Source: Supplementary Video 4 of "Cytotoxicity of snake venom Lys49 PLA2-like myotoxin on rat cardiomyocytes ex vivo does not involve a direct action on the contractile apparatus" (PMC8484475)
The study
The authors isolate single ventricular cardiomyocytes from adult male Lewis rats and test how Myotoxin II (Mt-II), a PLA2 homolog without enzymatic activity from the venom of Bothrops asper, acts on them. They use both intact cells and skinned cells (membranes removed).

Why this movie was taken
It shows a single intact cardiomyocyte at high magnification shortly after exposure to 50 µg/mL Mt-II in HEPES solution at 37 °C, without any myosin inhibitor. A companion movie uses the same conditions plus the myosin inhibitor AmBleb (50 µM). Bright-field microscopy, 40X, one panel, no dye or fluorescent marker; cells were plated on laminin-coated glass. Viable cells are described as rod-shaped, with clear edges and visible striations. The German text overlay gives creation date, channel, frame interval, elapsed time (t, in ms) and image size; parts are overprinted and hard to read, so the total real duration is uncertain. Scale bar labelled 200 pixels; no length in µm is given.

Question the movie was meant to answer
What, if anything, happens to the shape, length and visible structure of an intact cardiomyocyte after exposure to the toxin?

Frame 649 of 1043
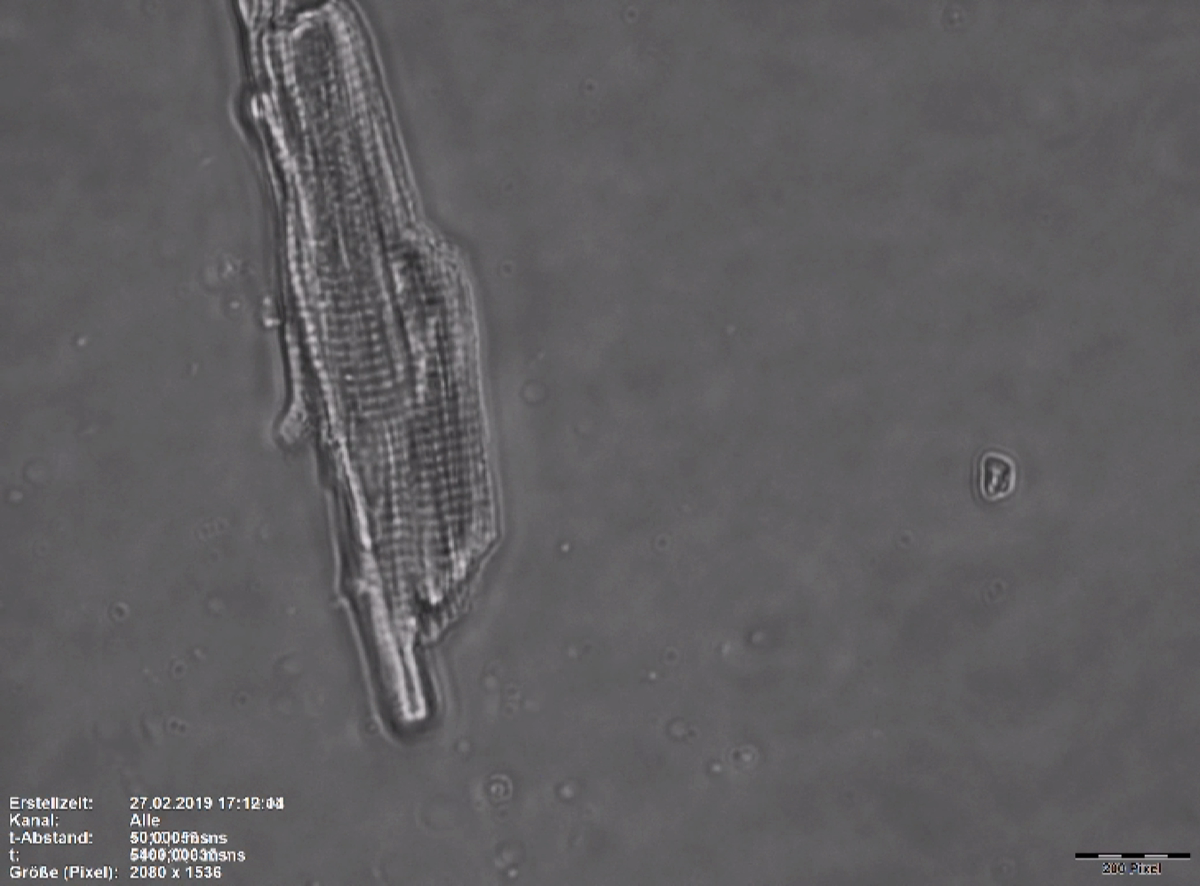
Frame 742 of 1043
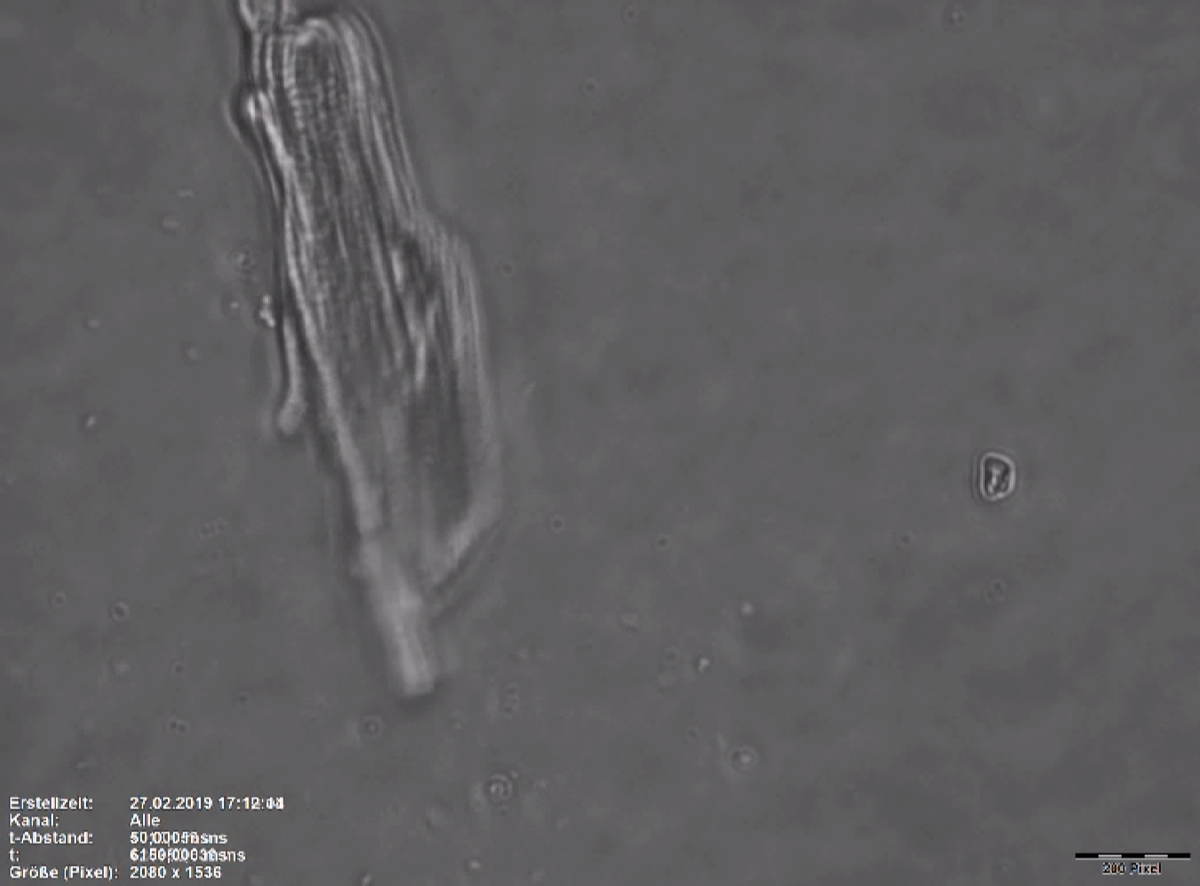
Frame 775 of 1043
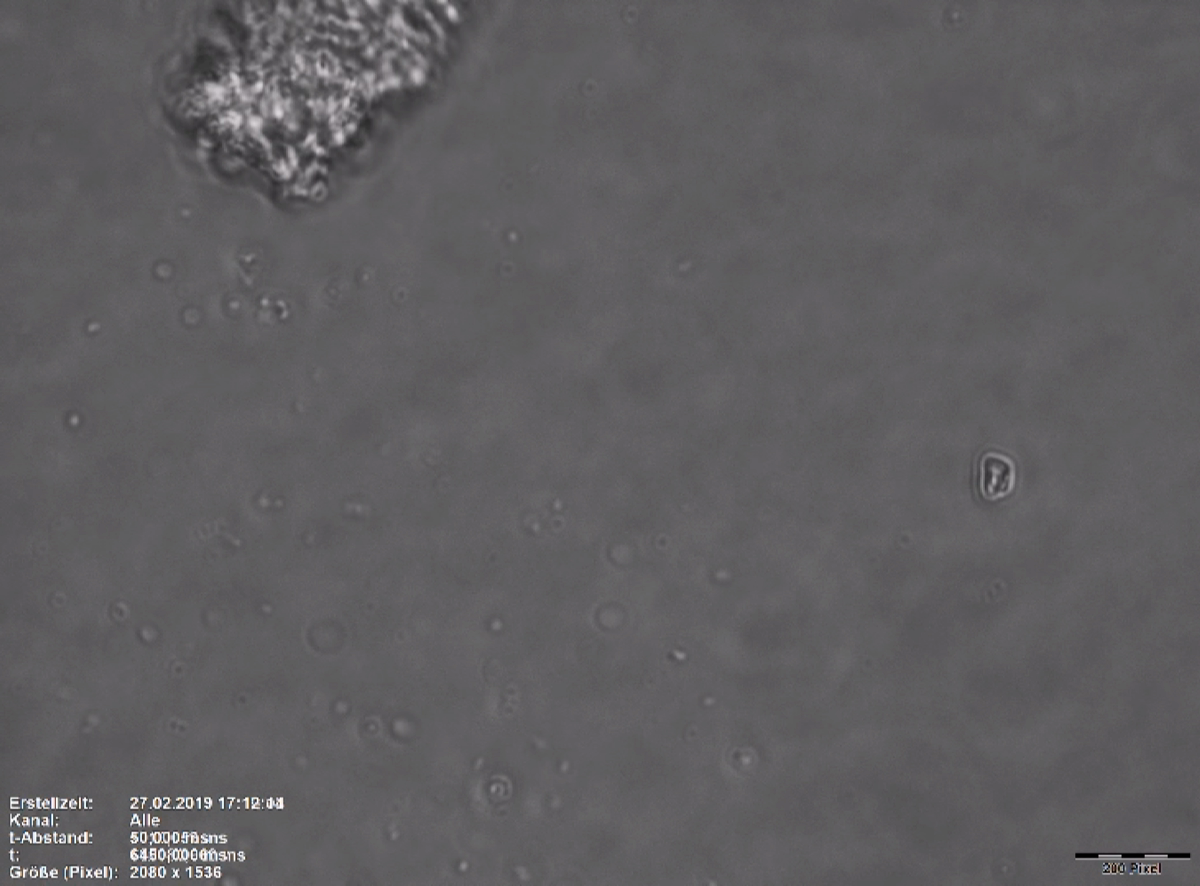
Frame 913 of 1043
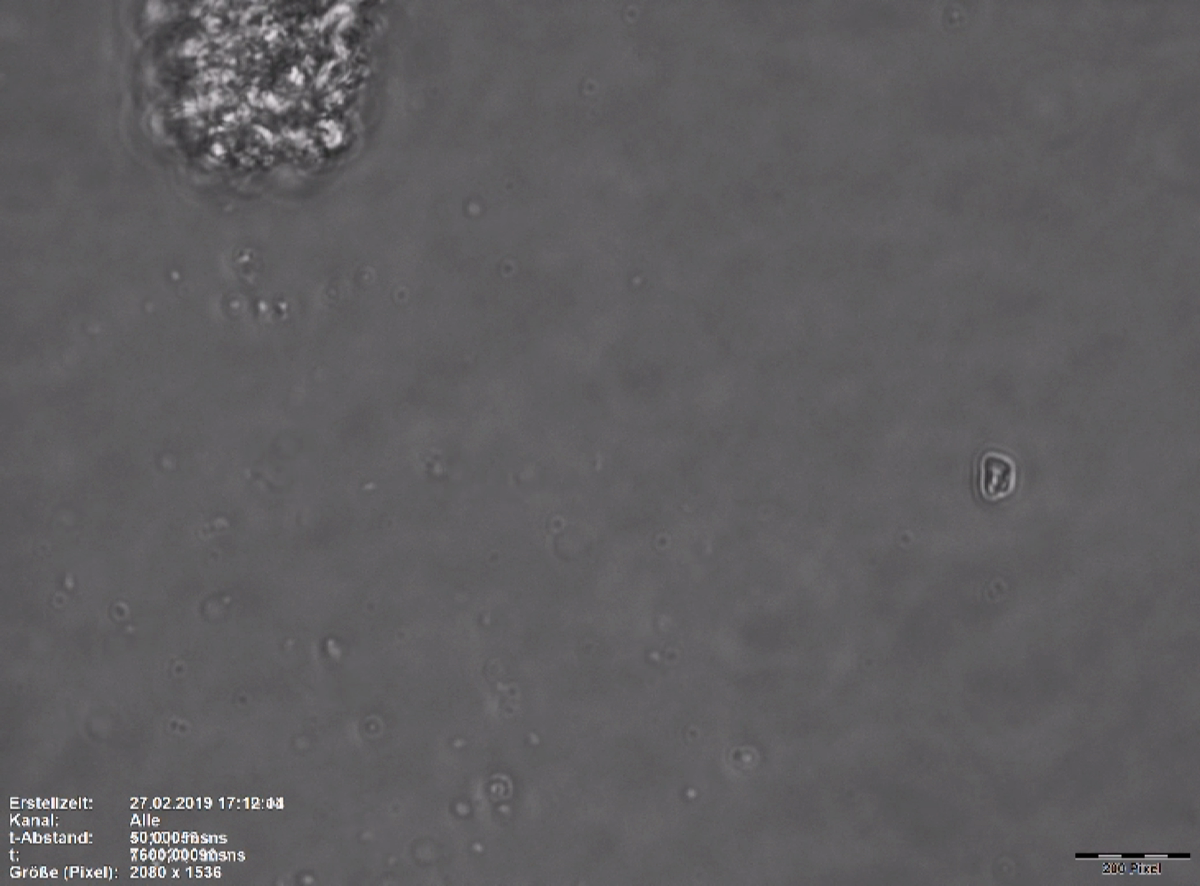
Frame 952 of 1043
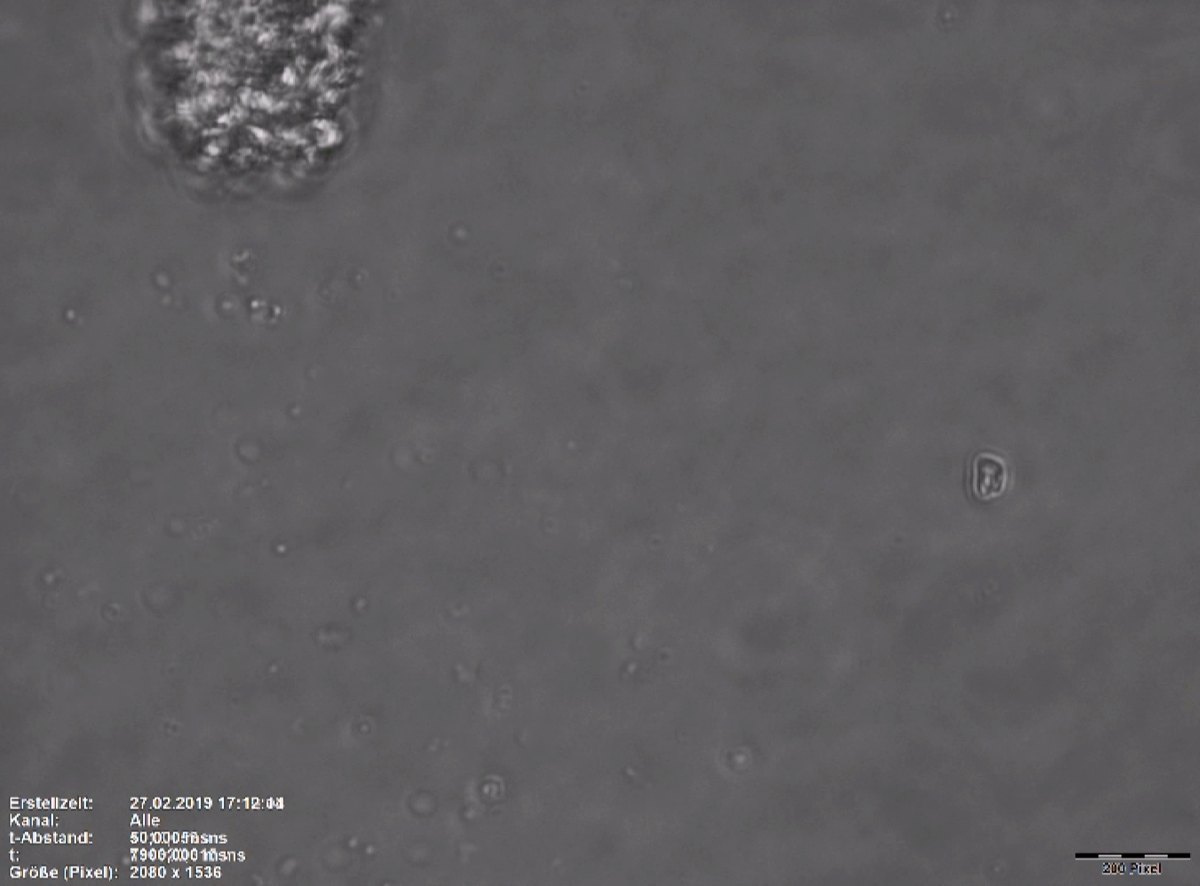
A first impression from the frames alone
The thinnest processes collapse last, which argues against uniform calcium entry over the surface. Seen: at frame 772 the body near the field edge is already granular, while the finger and side spur are still straight and elongated; by 775 both are gone into the mass. Established: thin processes have more membrane per volume, so equal leak density should raise their calcium fastest. Inference: the late collapse of the thin parts suggests overload spreading from a local site in the body, or an uneven distribution of toxin lesions. Fewer myofibrils in the processes, stronger calcium removal there, or passive dragging by the body could give the same order.

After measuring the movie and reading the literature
Poisoned heart cell crumples from one end
In the two heart muscle cells (2 of 2) that could be followed closely as a snake toxin made them collapse, crumpling began at or near one end and reached the other last; the thin tip of one cell was late, but so was the thick part beside it.

What cannot be said comes first. No calcium or dye image exists for these collapses, a test of where earlier twitches begin failed, and the cell's true upper end is at or beyond the field edge. Cause and exact starting site are untested.

The first reader saw that the body is granular while its thin finger and spur are still straight, and argued that thin parts should have filled with calcium first. The picture is real for the finger, but the comparison with thickness does not hold in this one cell.

The collapse is carried by about six distinct images at a nominal 50 ms. By eye, the upper end bends first at 745-749, a granular patch is there by 751-755, and the rest stays fibrous until 775. The texture measure supports this only from 761 onward: the intact cell scores 1877 px, then 890, 1657, 3496, 3164 and 6072.

Two comparisons separate thickness from position. The broad distal slab is as late as the finger, though its own length could not be measured. The spur, thin but rooted near the starting end, loses about 42% of its length against 38% for node to finger tip (eye-read landmarks, foreshortened). It is nevertheless still a spike at 773.

In Video 1 a rod with no thin process also crumples from one end: length 341 to 179 px, head widening to about 100 px, free half mostly keeping its width until late, with several broken masks and a clipped lower edge. That makes 2 of 2 uninhibited cells followed through collapse. With the myosin inhibitor, 0 of 2 cells shows a front. One tapered tip there stays extended while its cell shortens, then turns lobed; this is ambiguous. Videos 2 and 3 are too coarse.

A travelling hypercontraction front is the simplest account. Anchoring at the top with the free end reeled in could contribute. A calcium wave under even leak, or one weaker end, would look the same as a local breach, so uniform toxin damage is not excluded; only synchronous visible collapse is, for these two cells.

Fig. 6b of the source paper, made from this movie, already shows one end condensed and the other elongated, without comment in the passages read. The nearest opened work is saponin-injured rat myocytes with travelling calcium waves and local contraction. What is left is a description of order in two cells with this toxin.

Verdict: end-first collapse is seen in two cells and modestly interesting; 'thin parts collapse last' is not a separate finding.

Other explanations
1. Passive mechanics: attachment near the top with the free end reeled in (about 15%). For: the cell lifts and swings about the top-left node. Against: texture changes locally, and in Video 1 the head enlarges while the rest mostly keeps its width.
2. Defocus, foreshortening and 50 ms sampling create the order (about 8%). For: distal blur from 739, uneven texture measure. Against: clump and fibrous remainder coexist in about four images, and Video 1 repeats the order more slowly on playback.
3. Thin processes lag through geometry, calcium removal or few myofibrils (about 7%). For: the finger is among the last parts; the spur is still a spike at 773; in Video 5 one tapered tip stays extended while its cell already shortens, turning lobed only around frames 1501-1801. Against: the thick slab is equally late and the spur's shortening matches the cell's. Video 5 is ambiguous: the tip turns lobed while the body is still striated, it lies against a neighbouring cell, and myosin is inhibited.
4. Local lesions versus a store-driven wave under uniform leak cannot be separated here.

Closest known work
Nearest opened: PMC9842683 (keyword passages), saponin-permeabilised rat heart. Same: permeabilisation, calcium overload, waves travelling uni- or bidirectionally within single myocytes at about 118 µm/s with localised contraction, then contraction bands. Differs: saponin, whole heart, contraction bands rather than one end-to-end collapse, and bands persisted when waves were abolished. Left as new: only the end-first order of visible collapse in 2 isolated cells with this toxin, already visible in the source paper's Fig. 6b for one of them.
PMC8484475 (source, opened): same cell; whole-cell calcium only.
PMC10499977 (keyword passages): Mt-I and Mt-II hypercontract C2C12 myotubes; no within-cell order in the passages read.
PMC12325465 (review, keyword passages): spread across tissue and between cells.
PMC4188610 (search listing only, not opened): calcium entry in myotubes.
From memory, untested: hypercontracture starting at a damaged end of an isolated myocyte is familiar.

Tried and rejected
First striation FFT: mostly band-limit peaks near 16 px or lateral myofibril spacing; discarded. Angle-limited repeat worked on the distal slab before collapse but not on the top region, nor on anything after 751. First Video 1 segmentation included the text overlay; repeated with it cut off, still with broken masks. Granular-area threshold scores the intact cell above the next two images. Twitch-origin test failed (software error). My earlier reading that the Video 5 tip retracts early is withdrawn: its cell shortens first. No front speed is given: the clock is double-printed, the distal cell is foreshortened and Video 1's counter tracks playback.

